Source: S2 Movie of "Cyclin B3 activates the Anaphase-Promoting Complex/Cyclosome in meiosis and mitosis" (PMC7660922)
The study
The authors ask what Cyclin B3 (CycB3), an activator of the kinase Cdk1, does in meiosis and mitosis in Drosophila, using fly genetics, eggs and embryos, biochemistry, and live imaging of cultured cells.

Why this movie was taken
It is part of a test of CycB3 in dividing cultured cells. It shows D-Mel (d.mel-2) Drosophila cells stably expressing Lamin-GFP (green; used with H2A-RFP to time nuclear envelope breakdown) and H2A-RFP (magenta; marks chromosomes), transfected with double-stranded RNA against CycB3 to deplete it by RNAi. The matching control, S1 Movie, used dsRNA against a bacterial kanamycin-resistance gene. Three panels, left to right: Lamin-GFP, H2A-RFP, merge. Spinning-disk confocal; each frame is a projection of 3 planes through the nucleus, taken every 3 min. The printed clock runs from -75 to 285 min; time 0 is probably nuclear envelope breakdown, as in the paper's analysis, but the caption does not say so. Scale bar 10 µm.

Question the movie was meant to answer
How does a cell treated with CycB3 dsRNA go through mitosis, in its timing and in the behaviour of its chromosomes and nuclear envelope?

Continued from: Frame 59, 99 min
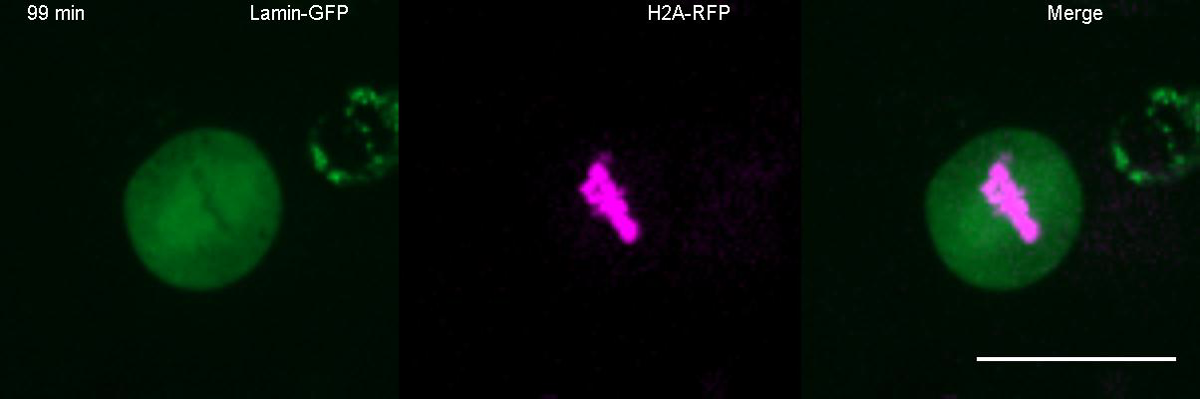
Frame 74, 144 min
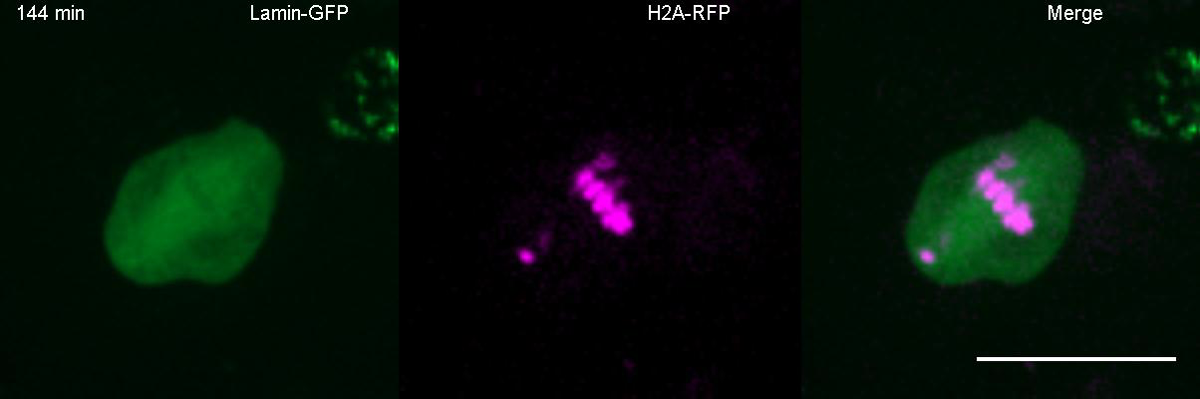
The cell is still arrested without anaphase at 144 min, but its hold on the aligned chromosomes is starting to fail. The H2A-RFP plate persists while loosening into a row of separate masses. A small body sits beside it at 105 min, and an arm reaches out at 135 min and stretches toward one pole at 138 min. At 141 min this has become two bodies in line, about 3 and 4 µm from the plate. By 144 min one is about 5 µm away near the cell edge, and the other has faded to a trace, probably out of focus. No matching set moves the other way, so this is not normal segregation. Loss of kinetochore attachment by one chromosome, whose two sisters then travel together, or sisters separating under prolonged spindle pulling, could explain it.

The round cell has lengthened to about 10 µm, roughly perpendicular to the plate, and its outline has become irregular. That could be spindle force or the start of cortical exit behaviour, but Lamin-GFP remains diffuse, arguing against completed exit. Faintly brighter lamin zones flanking the plate fit a bipolar spindle. The long alignment keeps an APC/C defect plausible, though the escapees could now sustain checkpoint signalling.

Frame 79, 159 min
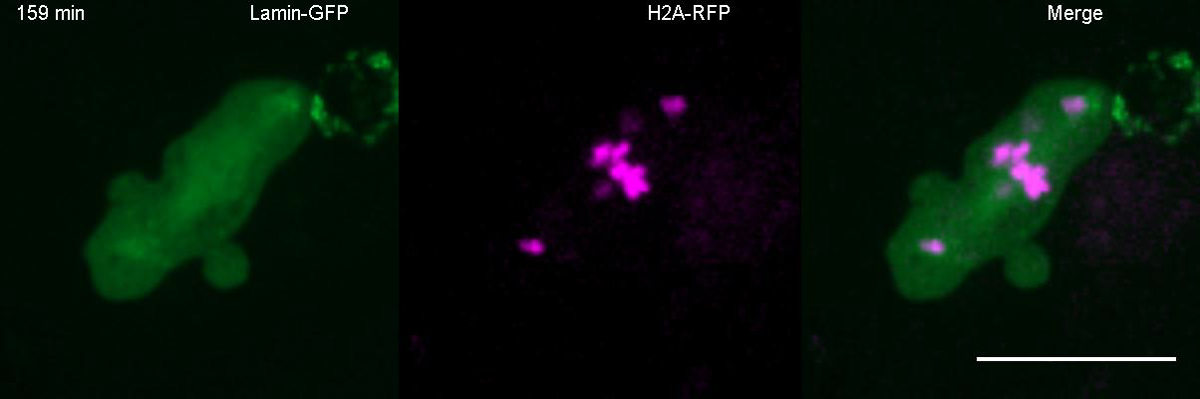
The cell now behaves as if it is attempting anaphase, but without separating most of its chromosomes. A second H2A-RFP body leaves one end of the plate by about 150 min and moves steadily toward the opposite pole, ending about 4 µm away; the first escapee stays about 6 µm out on the other side. This corrects my 144-min reading of a one-sided escape. The two could be separated sisters or different chromosomes, and fainter bodies also lie off the plate. Because most chromatin stays central in a distorting cluster, cohesion failing piecemeal under spindle pulling fits better than abrupt separase activation, although a weak, uncoordinated anaphase is possible.

The cell stretches from about 10 to 15 µm along the pole-to-pole axis and pushes out blebs, one narrow-necked. Anaphase cortical relaxation or falling Cdk1 activity could cause this, as could stress. Lamin-GFP remains largely diffuse, with slight brightening near both outlying bodies: perhaps early lamin recruitment or pole-associated membrane, but no closed envelope. Exit is therefore not established.

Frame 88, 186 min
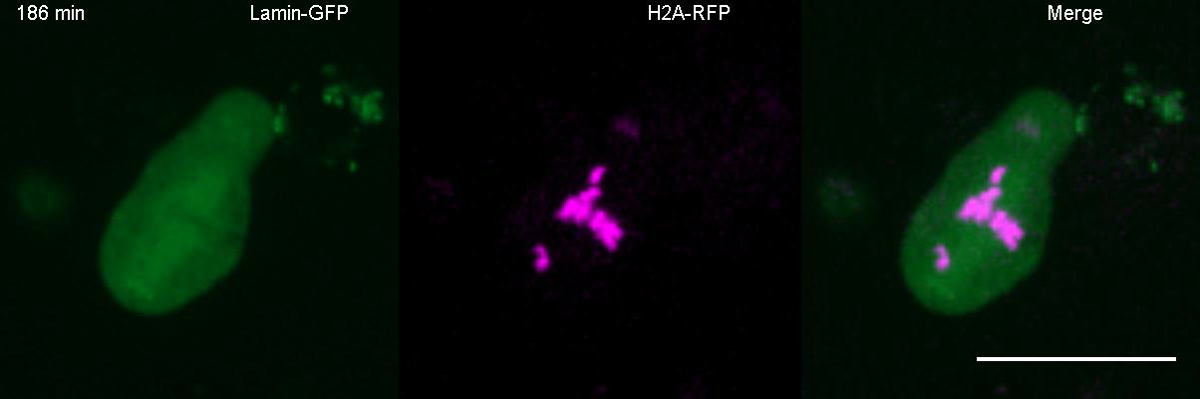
The cell has pulled back from its anaphase-like behaviour and is still arrested at 186 min. It stays stretched, at about 16 µm, until 165 min and keeps a bleb to 174 min. The bleb then flattens, and by 186 min the body has shortened to about 13 µm with a smooth pear shape, so cortical tension has probably recovered. No cleavage furrow divides it.

Lamin-GFP gathers as bright foci beside one outlying chromosome body from 162 min and as a small ring around the other by 171 min, then largely disperses by 186 min. This may be local lamin recruitment that remaining Cdk1 activity reversed, although pole-associated membrane is possible. A comparable reversal to a metaphase-like state occurs in Drosophila and human cells when cyclin destruction is blocked around anaphase onset (PMC6706241).

H2A-RFP remains condensed. The central cluster opens into a forked arrangement, and one rod pulls off toward a pole before rejoining it. Near one pole two bodies are visible at 177–180 min, and from 183 min only one, about 3.5 µm from the cluster, so the first outlier may have come back or another may have replaced it in focus. The outlier at the other pole stays nearly 5 µm away and dims, perhaps leaving focus. Sustained anaphase, my 159-min reading, now looks unlikely; fluctuating attachment or piecemeal cohesion loss during prolonged arrest fits better.

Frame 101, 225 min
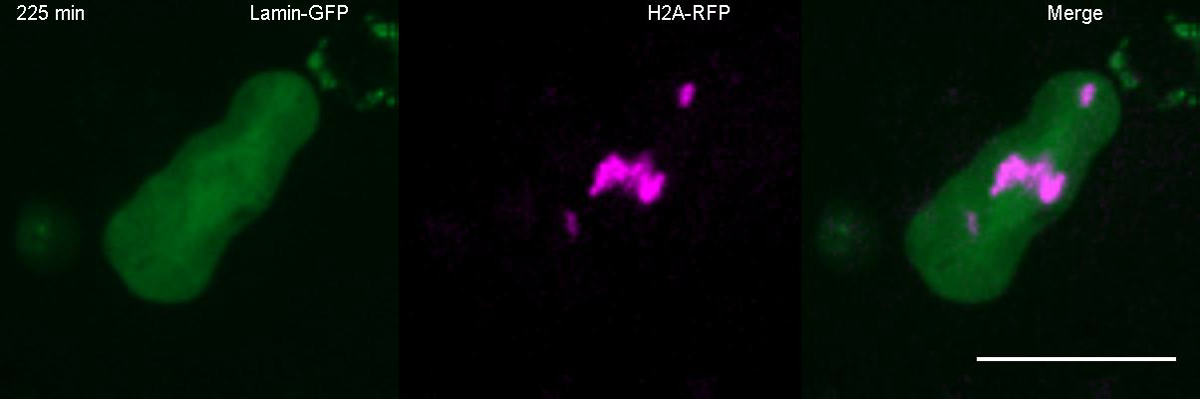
The cell is still arrested at 225 min, with its spindle apparently still moving condensed chromosomes. Two H2A-RFP rods stretch away from the central row toward one pole by 192–198 min. By 201–204 min one lies free of the row beside that pole's outlier; by 210 min no separate rod remains between them, and by 213 min the central chromosomes form a compact mass. They loosen again into a bent, lobed cluster by 225 min. This back-and-forth fits attachments that are repeatedly lost and remade better than anaphase, although some rods could be single sisters after partial cohesion loss. Outliers persist on opposite sides, about 5 and 3.5 µm from the cluster. The more distant one brightens sharply by 222 min, so its earlier dimming was probably a matter of focus.

The cell body first goes on shortening, to under 12 µm by 201–210 min, then stretches to about 14 µm by 225 min and develops a shallow waist near the chromosomes. This could be renewed cortical exit behaviour or spindle pushing, but it has not cleaved. Lamin-GFP stays diffuse, and its foci beside the outliers have not returned, so Cdk1 activity has probably stayed high enough to block envelope reassembly.

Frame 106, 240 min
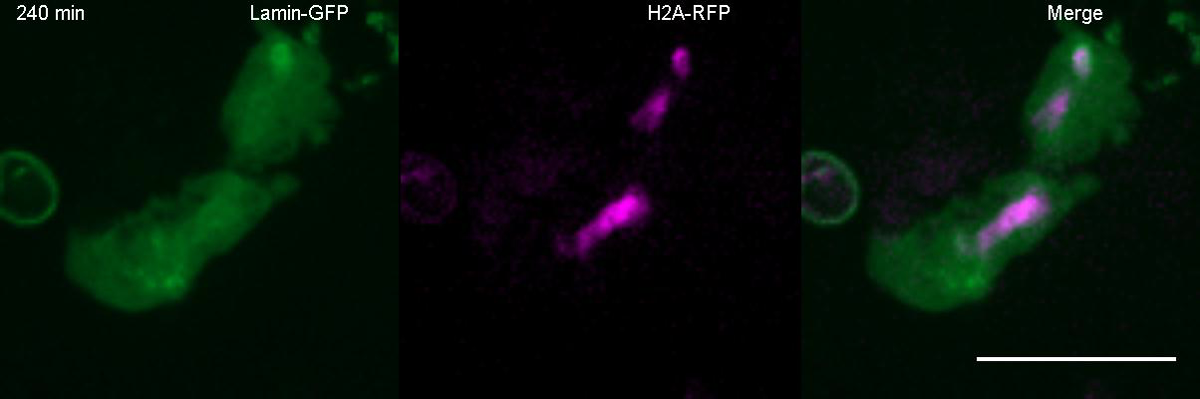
The cell finally exits mitosis about 4 h after envelope breakdown, dividing with very unequal chromosome segregation. It lengthens from about 14 to 18 µm by 234 min. At 231 min the central H2A-RFP cluster loosens into separate rods, and by 234 min they are strung out along the long axis. By 237 min a furrow has cut deeply between two groups: a few rods plus the distant outlier on one side, most of the chromatin on the other. At 240 min, when only a narrow neck, if any, joins the halves, the smaller set holds roughly 30% of the in-focus H2A-RFP.

Lamin-GFP foci appear near one pole by 231 min, and lamin gathers on the distant outlier itself from 234 min, then intensifies. With furrowing, this suggests falling Cdk1 activity and starting lamin recruitment, though no closed envelope has formed.

Late APC/C activation or slow cyclin loss (slippage) could explain the exit. No two matched sets part before the furrow, so elongation and cleavage may have pulled apart a mass that never underwent an ordered anaphase. S5 Movie, another CycB3-depleted cell, is captioned as cytokinesis without anaphase, with cyclin B persisting on chromosomes and centrosomes. Prior cohesion loss or faulty attachments could also explain the imbalance.

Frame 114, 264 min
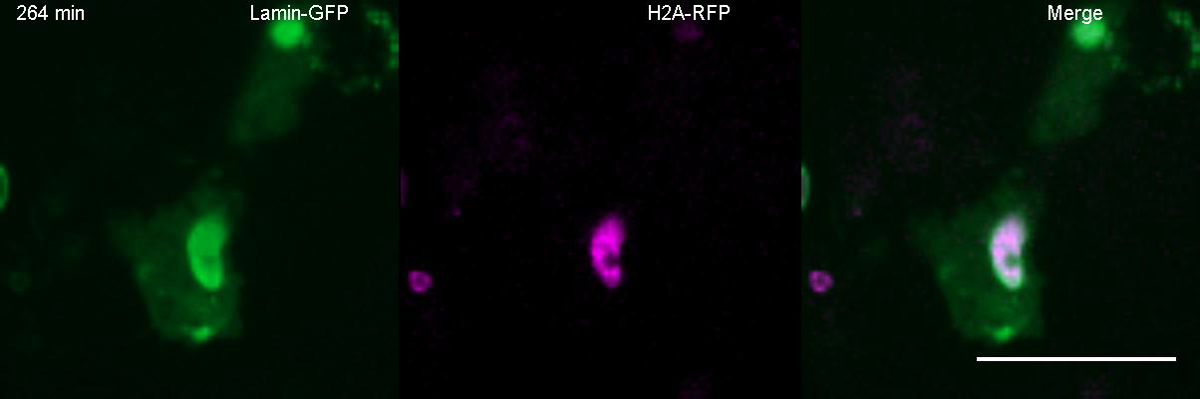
The cell has now left mitosis, ending as two separated daughters that rebuild nuclei around very unequal amounts of chromatin. In the small daughter, Lamin-GFP on the outlying chromosome body is about twice its surroundings by 243 min and intensifies into a ball about 2 µm across, like a micronucleus. Its H2A-RFP is faint, and its second chromatin mass has merged or left focus. In the large daughter, lamin builds gradually on the chromatin bar from about 243 min, reaches the same twofold enrichment only around 258 min, then outlines and fills a bent nucleus about 4 µm long by 264 min. The cytoplasm dims meanwhile, so lamin is probably being imported through a resealed envelope as Cdk1 activity falls. In other Drosophila cells, midzone Aurora B delays envelope assembly on chromatin that has not moved far apart (PMC6706241), which could explain the later nucleus.

The main chromatin stays a compact bar until about 255 min, then becomes mottled with a gap as it decondenses. The lamin focus at the large daughter's edge has no visible chromatin in the imaged planes, so it may be membrane or lamin on chromatin out of focus. Blebbing has largely subsided. Whether the nuclei are viable or balanced is doubtful.

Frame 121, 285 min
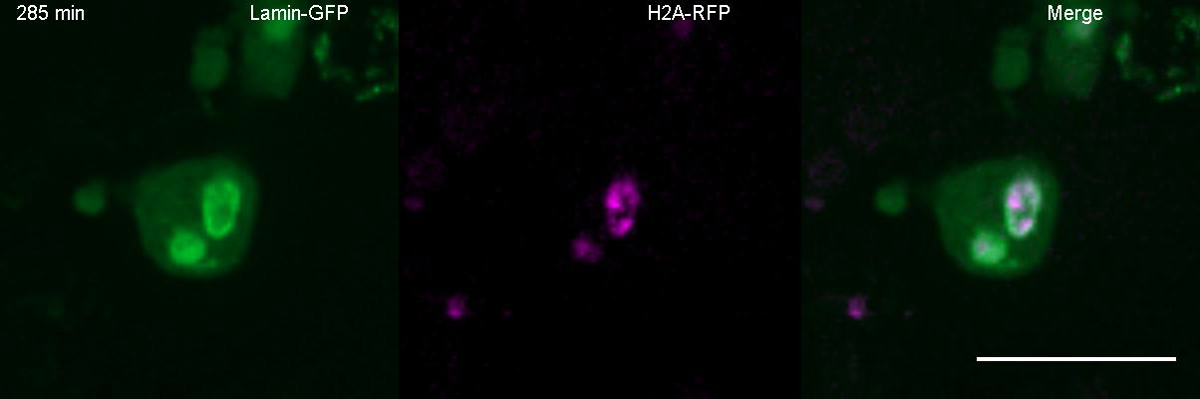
Both daughters are now in early interphase, and the large one holds two separate nuclei, so the failed segregation ends in micronucleation. Its main nucleus changes from filled with Lamin-GFP to sharply rimmed, while H2A-RFP loosens into clumps. Import and lamina assembly are probably continuing as Cdk1 activity stays low. A second nucleus, about 2 µm across, appears blurred at 273 min and is sharp, with H2A-RFP, at 276 min. Since it goes from absent to fully formed in 6 min, it probably assembled out of focus, perhaps around the earlier pole-side outlier; the bright lamin foci beside it could still be membrane.

The large cell rounds and smooths; a nearby lamin-containing body without visible H2A-RFP is probably a cytoplasmic bleb. The small daughter's nucleus persists, partly out of view. A second, fainter H2A-RFP patch with raised Lamin-GFP shows beside it at 270–273 min, then leaves focus, so this daughter too probably keeps its chromatin in two bodies.

Overall, this cell entered mitosis and eventually rebuilt envelopes, but spent about 4 h before exit, including nearly an hour with a tidy plate. The control cell in S1 Movie separates its sisters at 51 min and encloses two equal nuclei by about 63 min. That fits delayed anaphase onset, with fragmentation probably following from the long arrest; attributing it to CycB3 loss needs more cells.

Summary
Mitosis runs on Cdk1: its rise condenses chromosomes and opens the nucleus, and APC/C-driven loss of securin and cyclins then separates sisters and lets envelopes reform. This CycB3 dsRNA-treated cell starts in interphase with a closed, flexible lamina (-75 to -15 min). H2A-RFP resolves into condensed bodies from about -12 min, and Lamin-GFP leaks into the cytoplasm at 0 min. Lamina remnants vanish by about 24 min. The chromosomes gather by 9 min, scatter by 54 min, and form a tight plate by about 81-99 min, probably on a bipolar spindle. No anaphase follows. From about 138 min single bodies move toward opposite poles; the cell elongates to about 16 µm and blebs around a mostly central cluster (159-165 min), then retracts. It stretches again to 18 µm and furrows at 237-240 min, leaving roughly 30% of the in-focus chromatin in one daughter. Lamin gathers on one outlying body from 234 min and on the main mass from about 243 min, as Cdk1 activity presumably falls. By 285 min the large daughter holds a main nucleus and a smaller one, and the small daughter probably has two chromatin bodies as well.

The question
The movie answers partly. Condensation and envelope breakdown proceed (-12 to 24 min), so mitotic entry does not visibly fail. The cell then spends nearly 4 h before division (0 to 237 min), including about 55 min with a tidy plate (81-135 min). The control cell in S1 Movie keeps its chromosomes in one mass, separates sisters at 51 min and has two equal lamin-enclosed nuclei by about 63 min. The contrast fits delayed anaphase onset, perhaps through weak APC/C activation, but early misalignment and later escapees could also have sustained the spindle checkpoint. Chromosomes part unequally (231-240 min), perhaps by elongation and furrowing without ordered anaphase; S5 Movie, another CycB3-depleted cell, is captioned as cytokinesis without anaphase, with cyclin B incompletely degraded. Envelopes reassemble late but do so, around separate chromatin masses (234-285 min). Depletion, spindle, cohesion and cyclin levels are not shown here. This is one cell against one control, so attributing the delay to CycB3 needs many of each.

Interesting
1. The cell stretches and blebs, gathers lamin on outlying chromosomes (162-171 min), then retracts and disperses it by 186 min. Cdk1 activity may have dipped and recovered, or cortical tension failed temporarily. In Drosophila and human cells, blocking the proteasome around anaphase onset can likewise return cells to a metaphase-like state (PMC6706241). The reversal is clear; the cause is uncertain. A Cdk1 activity sensor or cyclin B-GFP, with a myosin marker, would test this.

2. Chromatin bodies leave an established plate from about 138 min and stay near opposite poles. Cohesion may fail piecemeal under prolonged spindle pulling, as several kinds of long metaphase arrest produce in human cells (PMC3149067), or attachments may be lost. Confidence is moderate for the movement, low for cohesion loss. Centromere and tubulin markers would distinguish these; arresting control cells equally long by proteasome inhibition would test whether delay alone suffices here.

3. Lamin on the small daughter's outlying chromatin reaches twice its surroundings by 243 min, but on the main mass only around 258 min; the control's two nuclei enclose together. Midzone Aurora B could delay the main mass, or chromatin amount could matter. Confidence is moderate, because bodies leave focus. Full-depth imaging with an import reporter and timed Aurora B inhibition after furrowing would test this.

